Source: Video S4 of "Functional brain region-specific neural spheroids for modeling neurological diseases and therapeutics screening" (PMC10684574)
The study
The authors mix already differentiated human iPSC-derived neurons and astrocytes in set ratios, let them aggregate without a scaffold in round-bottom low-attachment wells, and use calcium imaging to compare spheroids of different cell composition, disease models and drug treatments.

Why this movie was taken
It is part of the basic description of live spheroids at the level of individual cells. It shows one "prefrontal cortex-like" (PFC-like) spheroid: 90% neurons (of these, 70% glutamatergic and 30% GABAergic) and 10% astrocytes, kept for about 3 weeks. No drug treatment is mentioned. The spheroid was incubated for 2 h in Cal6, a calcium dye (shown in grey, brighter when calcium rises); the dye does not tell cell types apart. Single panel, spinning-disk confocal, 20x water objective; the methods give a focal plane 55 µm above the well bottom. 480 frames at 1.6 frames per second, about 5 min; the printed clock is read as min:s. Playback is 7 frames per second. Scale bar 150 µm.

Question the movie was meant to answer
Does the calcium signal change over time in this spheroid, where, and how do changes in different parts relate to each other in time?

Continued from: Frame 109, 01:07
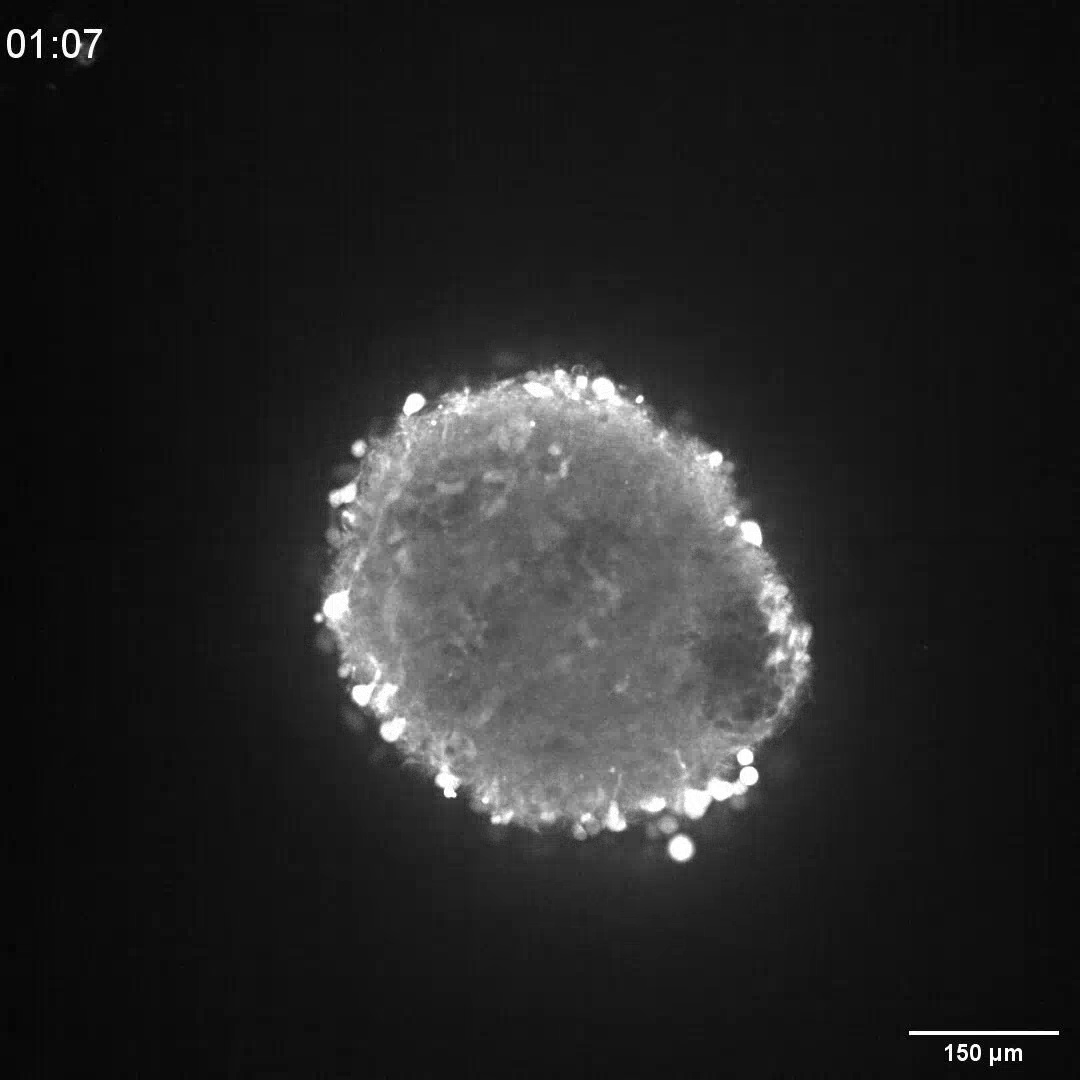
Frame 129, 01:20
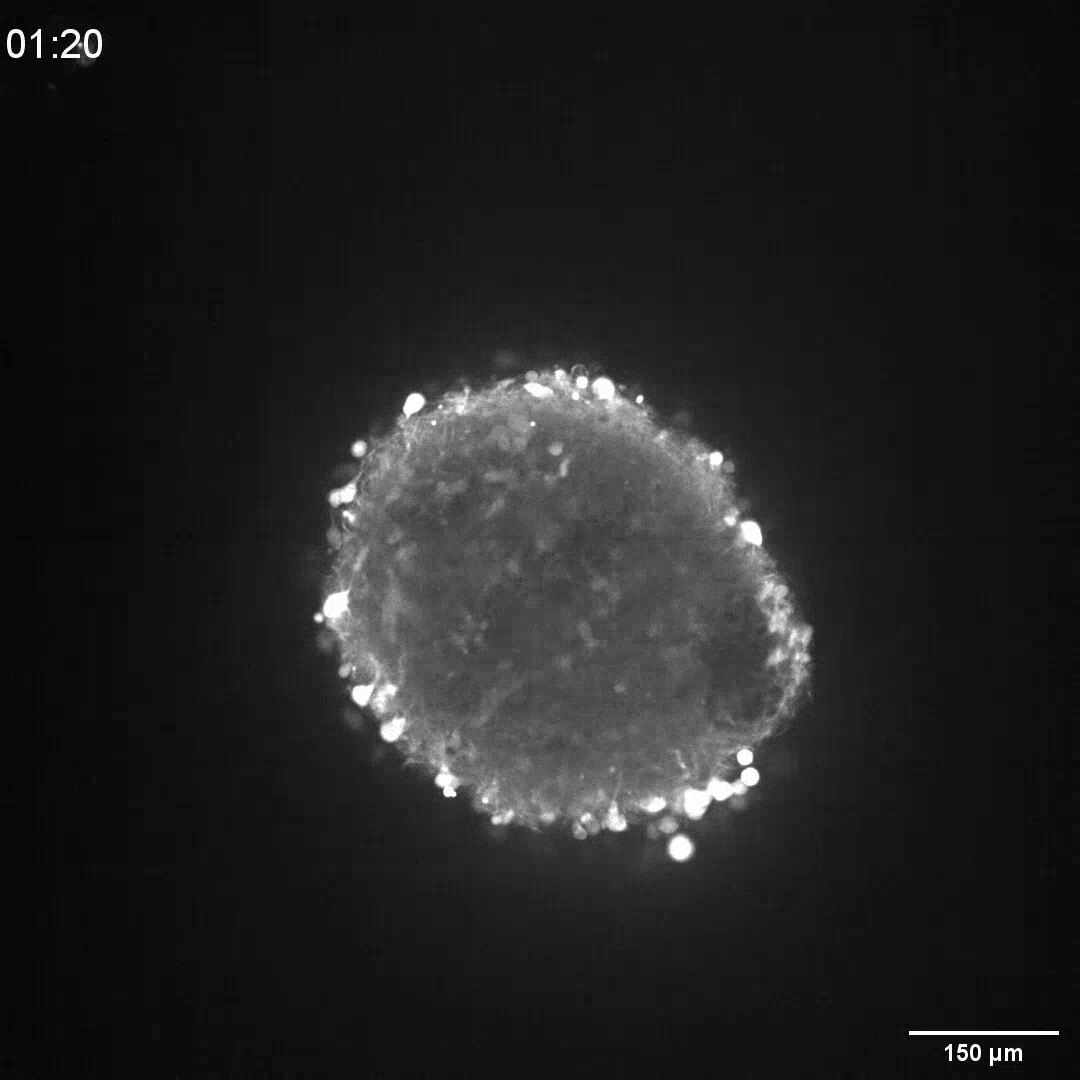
The network fires two more bursts, near 01:12 and 01:16, and both lift calcium across core and margin as high as at 01:07. Between them calcium clears fully, and by 01:20 the spheroid is back at its low level. Spacing stays at 4.6 to 4.8 seconds. Equal peaks at equal spacing suggest that each pause restores about as much releasable glutamate and membrane excitability as the burst consumes, so the network shows no sign of fatigue.

As the neurite haze clears, a small star-shaped group of bright profiles in the interior stands out. It could be a branched astrocyte or several clustered cells. It exceeds its immediate surroundings by the same amount at peak and trough, so its appearance need not mean activation; steady dye brightness on top of the changing haze explains it. The rounded upper-pole cells remain visible at 01:20. The flank pocket still responds weakly, and the surface cells stay bright.

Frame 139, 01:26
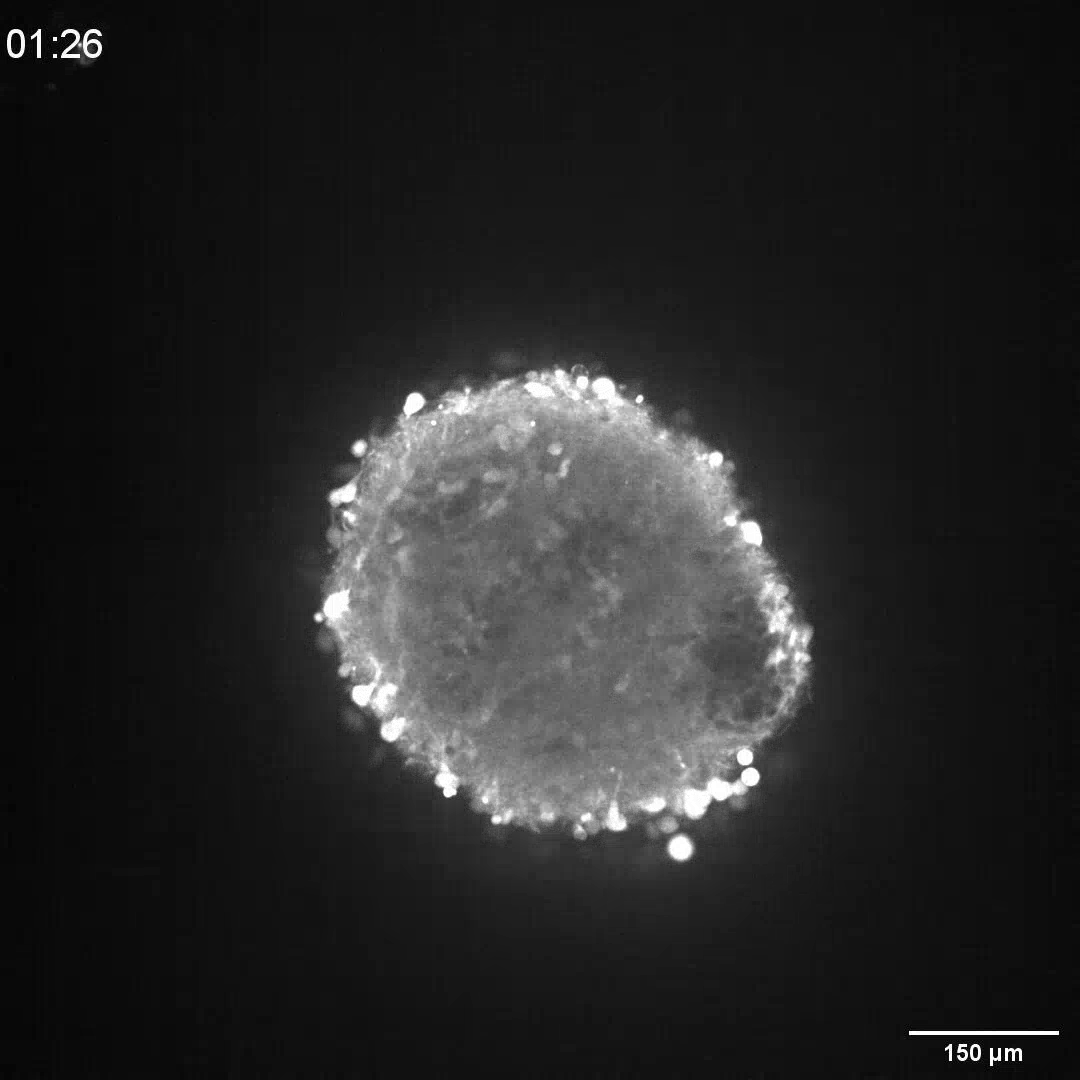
The network fires two more spheroid-wide bursts, at about 01:22 and 01:26, and shows how abruptly each ignites. Calcium is still low at 01:21, reaches its peak across core and margin within about 0.6 s, has fallen well back by 01:23 and is low again by 01:24 to 01:25, before the second jump at 01:26. An onset this fast fits recurrent excitation spreading through synapses. The slower fall, to about a third of the peak in roughly two seconds, probably reflects firing that has stopped while pumps remove calcium and the dye lets it go. Onsets are about 4.7 seconds apart, in line with the cycles before.

Across the cycle the star-shaped group and the upper-pole cells stay in place and keep much the same brightness relative to their surroundings, so they add no visible rhythm of their own here. The flank pocket again responds little.

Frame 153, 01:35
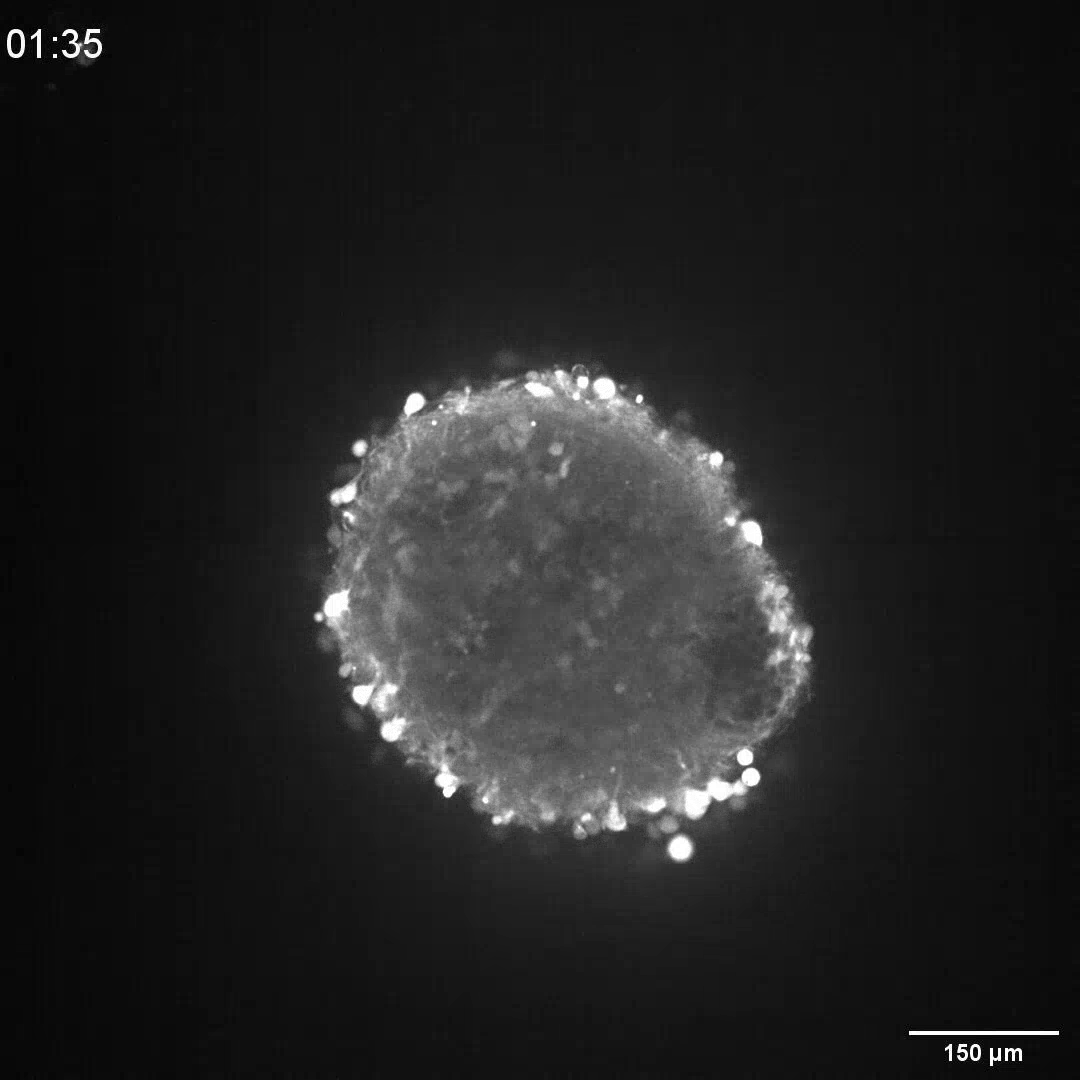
The network completes one burst decay and fires once more, on schedule. Calcium falls across core and margin from the 01:26 peak to a low by 01:29 to 01:30, rises throughout the spheroid at 01:30 to 01:31, drains through 01:32 and 01:33, and is low at 01:35. The spacing from 01:26 is about 4.6 seconds, so the low at 01:35 is the ordinary end of a cycle and not a pause. By then the network has cleared its calcium and should be close to recovered.

The 01:31 burst looks a little lower than the one at 01:26 because its onset falls partway through one moment, at 01:30, so the true top lies between two moments. Firing need not have been weaker.

The upper-pole cells and star-shaped group persist through the low, so their signal does not depend on the burst itself. The flank pocket contrasts less as its neighbours dim.

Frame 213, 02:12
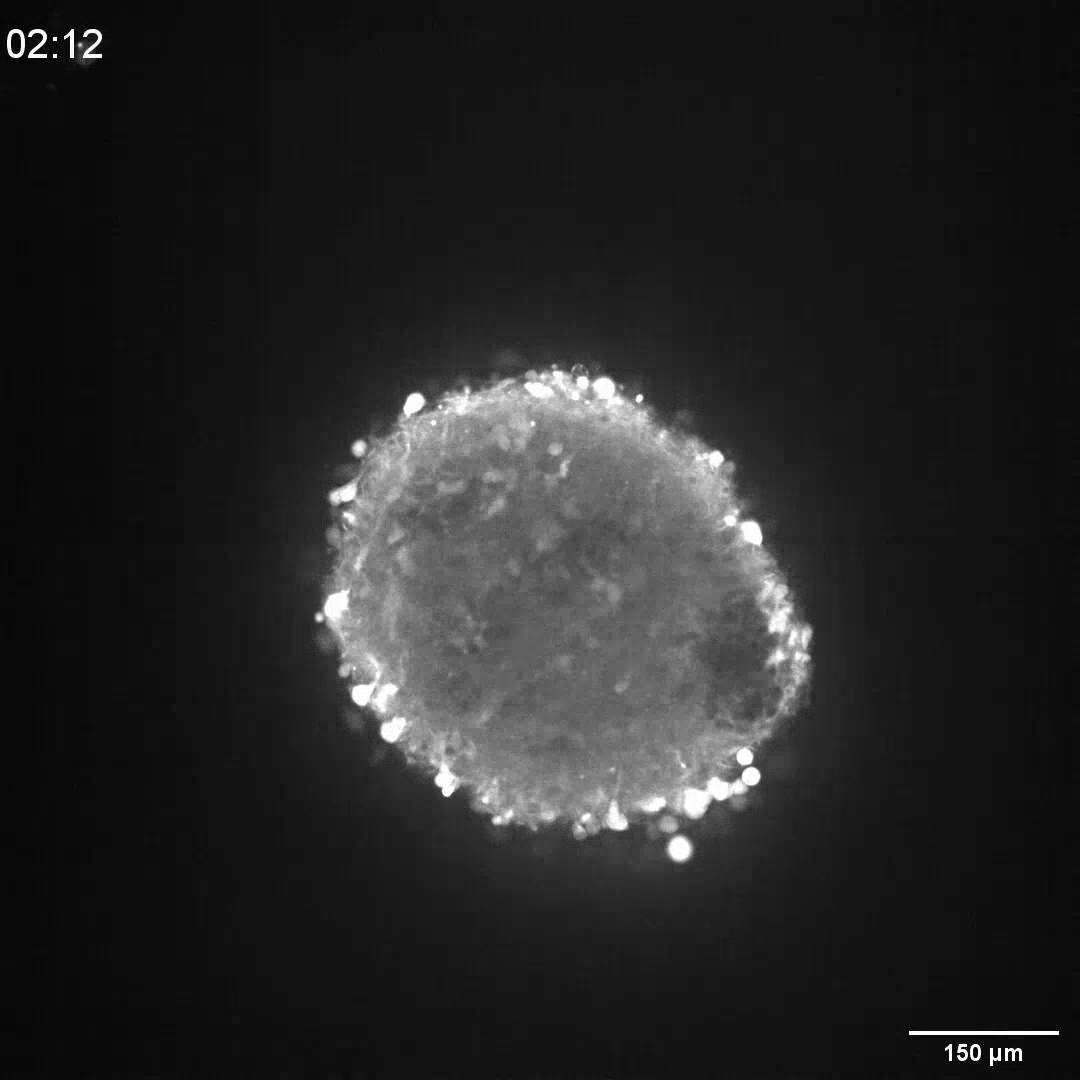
The network fires nine further bursts between 01:35 and 02:12, the last just peaking, and every one returns to the same low. The intervals stay between about 4.5 and 4.8 seconds, so recovery sets a steady pace. Core and margin share every burst, which shows that synaptic coupling persists past two minutes.

Two kinds of single-cell behaviour stand out against this beat. The triangular interior cell brightens far above its surroundings with the bursts at 01:35, 01:49 and 02:03 and decays over several seconds, while it adds little at most of the others. It seems to be recruited by only some bursts, perhaps because its own threshold is close to the drive it receives.

One rounded cell in the upper-pole group brightens gradually from about 01:40, is highest near 01:57 and has dimmed again by about 02:15, while its neighbours stay the same. A diffuse patch beneath the nearby margin also swells and fades around 01:53. Such half-minute rises resemble astrocyte calcium signals, but a slowly changing neuron or a small focus shift could also produce them. The flank pocket again contrasts most when its neighbours are active.

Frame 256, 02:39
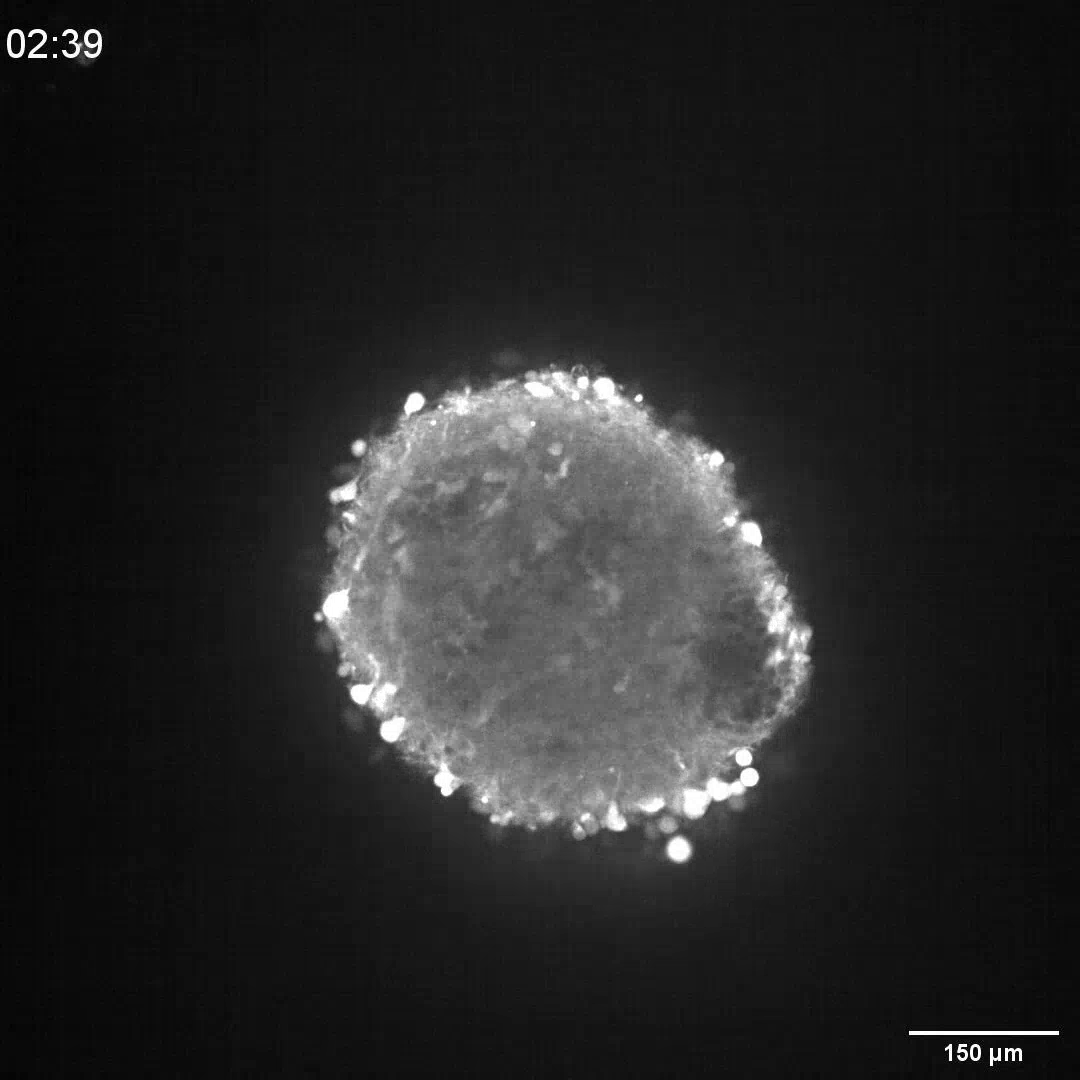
The network fires six more full bursts, near 02:16, 02:21, 02:26, 02:30, 02:35 and 02:39, and calcium falls to its resting level before each. Peaks keep the same height and the spacing is about 4.6 seconds, so neither weaker firing nor lasting calcium develops. At this stage the rhythm is almost as even as a clock. That suggests a deterministic recovery, such as the decay of calcium-activated potassium currents, more than ignition by chance.

The triangular interior cell again goes beyond the shared signal, just after the 02:12 burst and more strongly with the one at 02:30, each time fading over about four seconds. It stays close to its usual contrast at the other bursts. The rounded upper-pole cell that had brightened slowly dims further.

The star-shaped group sinks into the neurite glow at each peak and re-emerges as it fades, as steadily bright cell bodies would. The flank pocket rises and falls at the same time as its neighbours but by less than half as much, so its cells or neurites share the bursts with a weaker signal.

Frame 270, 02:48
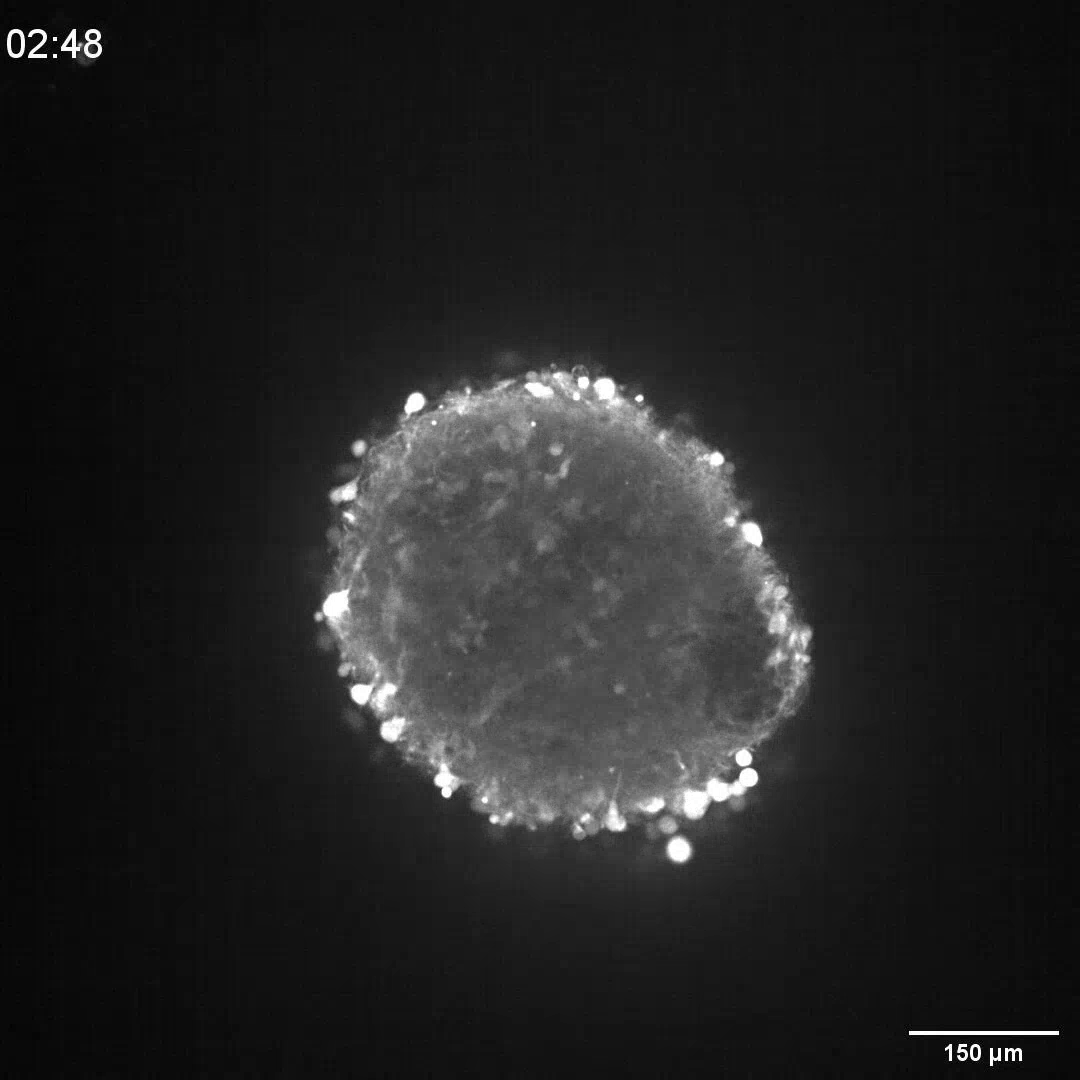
The network completes one full burst cycle and reaches the end of the next recovery phase. Calcium falls across core and margin from 02:39 to a low at 02:42, begins to rise at 02:43, peaks at 02:44, then drains gradually to a low at 02:48. The rise takes little more than half a second and the decline about four, consistent with a brief shared burst followed by slower clearance by pumps and exchangers. The 02:39 and 02:44 bursts lie about 4.6 seconds apart, so re-ignition keeps the same pace, and the low at 02:48 is an ordinary trough.

At 02:43, caught early in the rise, the interior is slightly further along than the margin, as at 00:48. That again hints that excitation starts in the interior and spreads outward very quickly.

The star-shaped group and elongated cells stand out in both troughs. The flank pocket contrasts most at the high points, supporting a weaker response there.

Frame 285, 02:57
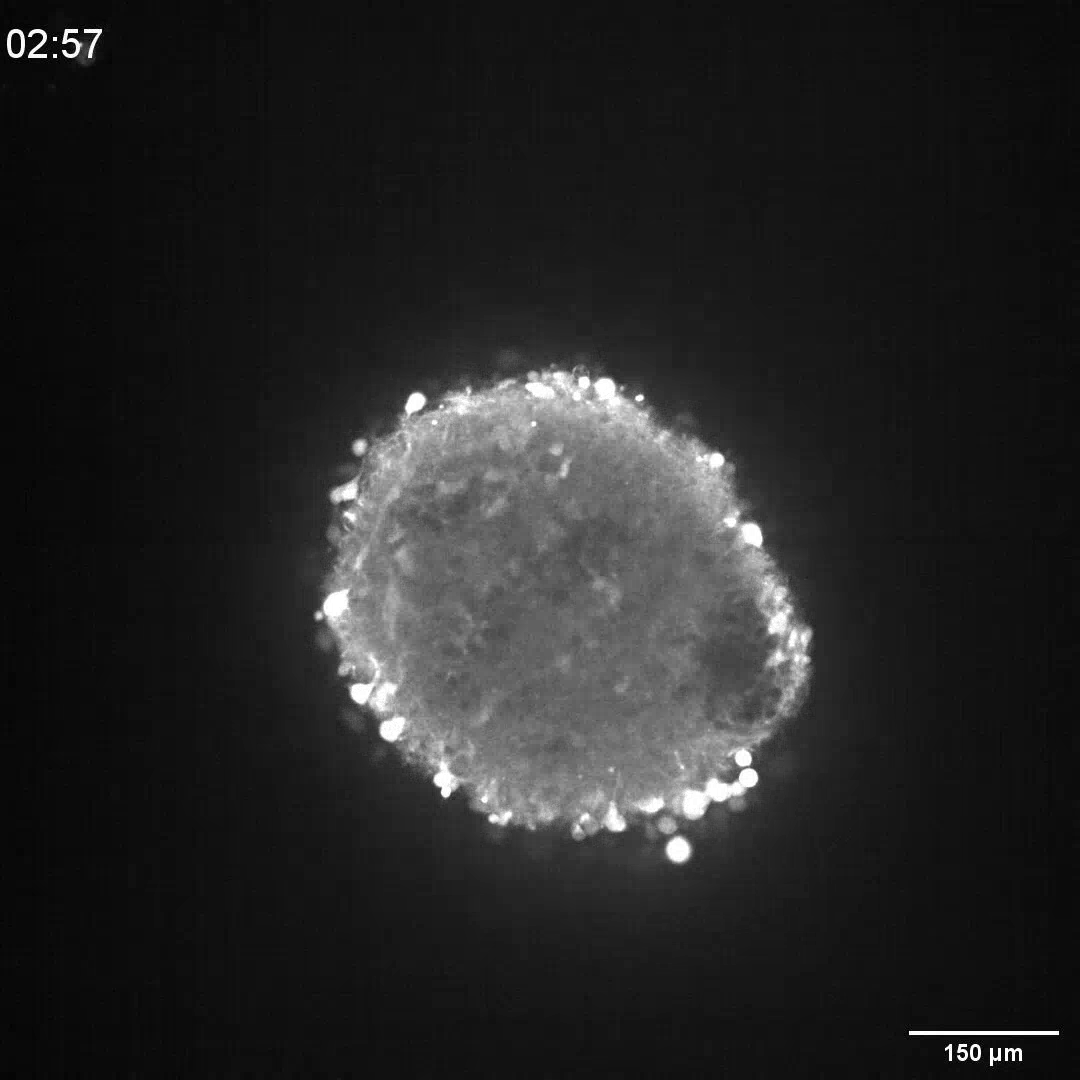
The network fires three more spheroid-wide bursts, near 02:48, 02:53 and 02:57. Each lifts calcium across core and margin to the same height, drains to the resting level within about four seconds, and is followed by the next after 4.4 to 4.6 seconds. The burst at 02:48 itself came on time after the one at 02:44. Timing this regular leaves little room for chance ignition by a few neurons: once synapses and membrane currents have recovered, the network fires promptly. In network models, spike-driven adaptation alone can give regular bursts with periods up to several seconds, without inhibition or synaptic plasticity [PMC5808224].

At 02:57, neurite-rich material brightens around small dark profiles, especially inward from the upper pole. These are probably cell bodies that load or respond weakly, which again points to neurites as the main source of the burst signal. The flank pocket rises less than its neighbours as before, and the round surface cells show no clear transients.

